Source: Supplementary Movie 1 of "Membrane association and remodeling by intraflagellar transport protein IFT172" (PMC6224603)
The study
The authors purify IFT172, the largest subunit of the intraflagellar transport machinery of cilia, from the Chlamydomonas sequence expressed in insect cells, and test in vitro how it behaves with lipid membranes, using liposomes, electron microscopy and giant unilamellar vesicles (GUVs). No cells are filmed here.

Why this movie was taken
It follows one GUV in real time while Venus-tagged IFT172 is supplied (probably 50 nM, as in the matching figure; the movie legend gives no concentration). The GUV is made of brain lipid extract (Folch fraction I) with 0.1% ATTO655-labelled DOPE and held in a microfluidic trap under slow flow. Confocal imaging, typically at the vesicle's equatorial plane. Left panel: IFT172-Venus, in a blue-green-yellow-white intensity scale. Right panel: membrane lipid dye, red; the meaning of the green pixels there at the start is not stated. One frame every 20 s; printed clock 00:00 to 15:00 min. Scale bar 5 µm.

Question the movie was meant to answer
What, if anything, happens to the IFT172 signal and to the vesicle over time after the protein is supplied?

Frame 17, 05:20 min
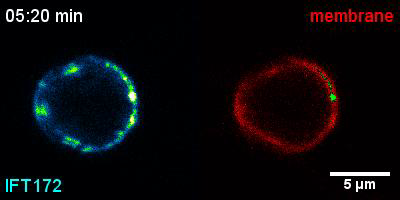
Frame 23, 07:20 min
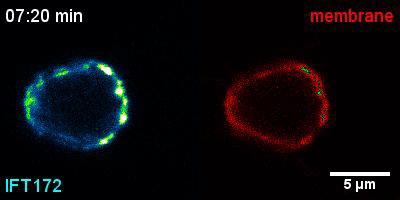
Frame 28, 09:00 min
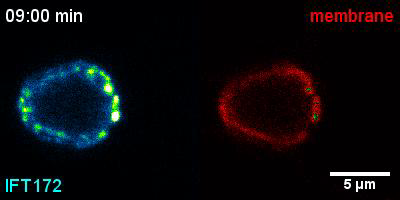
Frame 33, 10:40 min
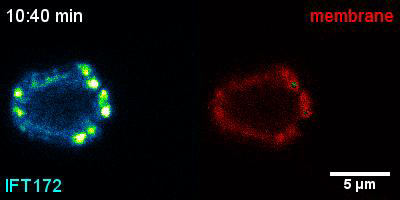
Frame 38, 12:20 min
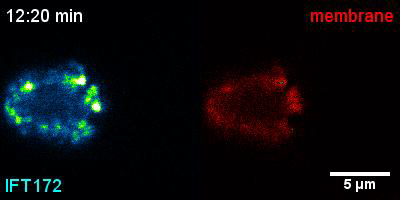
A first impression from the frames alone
Two IFT172 clusters first move apart while the vesicle shrinks, then keep a fixed spacing across a break in the lipid rim. Frames: the pair is about 1.9 µm apart at 05:20, 2.3 µm at 07:20, and 2.4-2.5 µm from 09:00 to the end, while the vesicle section loses area throughout. A third cluster becomes visible between them at 07:20. Other clusters rearrange within 20 s. From about 09:00 the pair lies on opposite sides of a dim lipid gap, and the spacing still does not change. Knowledge: objects on one shrinking fluid membrane should come closer or wander, and an unconnected lobe should drift away under flow. Inference: the patch grows by insertion of protein or membrane, then sets as a cross-linked unit. Either a protein bridge without visible lipid or an out-of-plane membrane neck holds the lobe.

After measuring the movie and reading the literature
Two protein clusters keep distance as vesicle shrinks
On one lipid vesicle that shrinks after a cilia-transport protein binds it, two bright protein clusters first become farther apart and then stay about 2.5 µm apart for the last six minutes while a dim notch deepens between them; why they do so is untested.

The tests that would settle the cause - bleaching the late patch, z-stacks through the notch, more vesicles - cannot be made from this movie. What follows is one pair on one vesicle.

IFT172, a cilia-transport protein, coats a charged lipid vesicle held in a trap, gathers into bright clusters, and the vesicle shrinks and loses its round shape. On the side away from the trap neck, two clusters stay recognisable throughout. Their distance is 1.95±0.09 µm in frames 17-22, 2.34±0.06 in 23-27 and 2.50±0.04 in 37-46. Automatic linking, with no knowledge of the pair, follows both through 30 of 30 frames with the same result. Meanwhile the section area falls about 27%; even shrinkage would have brought them to 1.66 µm.

The pair differs from the rest. It is re-found in 44/46 tests, other right-side clusters in 48/84, and left-side clusters in 13/71, which is chance. All five tracks lasting at least eight frames lie on the right. An earlier count of mine had included label pixels and is replaced.

Several results go against a simple rigid patch. The rise is mostly a step at frames 22-23, when the vesicle jumps and a third cluster appears, so tilt may contribute. The pair was already persistent earlier (19/22), so nothing shows that it "sets". The shoulder-to-lobe distance lengthens. Another right-side cluster keeps its distance less well. The break is weaker than it looks: lipid in the notch is below the median ordinary rim in 6/6 late frames, but below the dimmest rim in only 4/6, and always above interior haze; protein there is about ordinary coat level. Continuous membrane, a neck out of plane, or a thin protein bridge all remain possible.

Fig. 4b-c show this same vesicle, rotated, to 4:20, and place the trap neck on the movie's left. Flow would then press the lobe on rather than carry it off, which removes one argument for a bridge. Flow may also gather clusters on this pole, the main rival, although one cluster drifts about 2.2 µm relative to the vesicle centre.

I favour a slowly deforming protein-lipid patch that folds at a notch, at about 40%. The paper's FRAP recovery speaks against a solid coat, though the brightest cluster was not bleached. A solid GUV coat that resists suction and cracks is known for clathrin. What is left as new is a description: in one IFT172 vesicle, a lasting pair at fixed spacing during shrinkage, in a late phase the paper does not discuss.

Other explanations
1. Flow or trap geometry keeps clusters on this pole, without stiffness (30%). Fig. 4b is this movie turned 90°, and the neck lies on the movie's left. For: all long tracks are on the right; flow towards the neck would press the lobe on, not carry it off. Against: A moved from (45,-9) to (22,-23) px relative to the vesicle centre, about 2.2 µm, so it is not simply pinned. Flow direction is inferred.
2. Projection or tilt (20%). For: the step coincides with a vesicle jump and C's appearance; haze rises later. Against: hiding 2.49 µm in frames 17-22 needs 1.55 µm in depth, though only 0.86 µm in 23-27. It could explain part of the rise; it does not readily explain the later constancy.
3. Insertion of protein or membrane widens the patch (5%). For: B brightens. Against: the rise is mostly a step at the shape change; patch area was not measured.
4. IFT172 bridge without visible lipid (5%). For: gap IFT172 is about ordinary coat level, so a thin bridge is not excluded. Against: gap lipid stays above interior haze in 6/6 sampled late frames, and both channels fall together (rho 0.88).
An out-of-plane neck, or continuous dim coated membrane, is compatible with all of these.

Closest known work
PMC6224603 (source, opened): same vesicle and clusters to 4:20, described as mobile; no spacing or late phase.
PMC4346611 (nearest other paper, passages opened): clathrin/AP180 on GUVs forms a solid coat with no FRAP recovery that resists pipette aspiration and then cracks. Same: a coat that resists deformation of a GUV. Differs: homogeneous clathrin polymer, stiffness tested by bleaching and suction, cracks in protein. Left as new: only the description, in one IFT172 vesicle, of a persistent pair at fixed spacing during shrinkage; stiffness is not tested here.
PMC13220298 (passages opened): DNA shells keep GUV shape; different material.
PMC8188222 (passages opened): charged GUVs collapse after poration; no fixed spacing.
PMC13290226 (keyword passages): later IFT172 paper; no GUV test in the passages found.

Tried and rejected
Duplicate frames: none. My first count of other clusters (69/144 left half) included printed-label pixels; corrected to 13/71. The label-contaminated pair list and tracks in a check are also discarded. My first statement that the gap is dark and down to haze in both channels did not survive the path measure. Steady growth by insertion: the rise is mostly a step. One rigid body: A-C lengthens. "Mobile, then sets": A and B were persistent in 19/22 tests before frame 23. A lobe carried off by flow: trap geometry suggests otherwise. Ten literature searches gave no direct match.

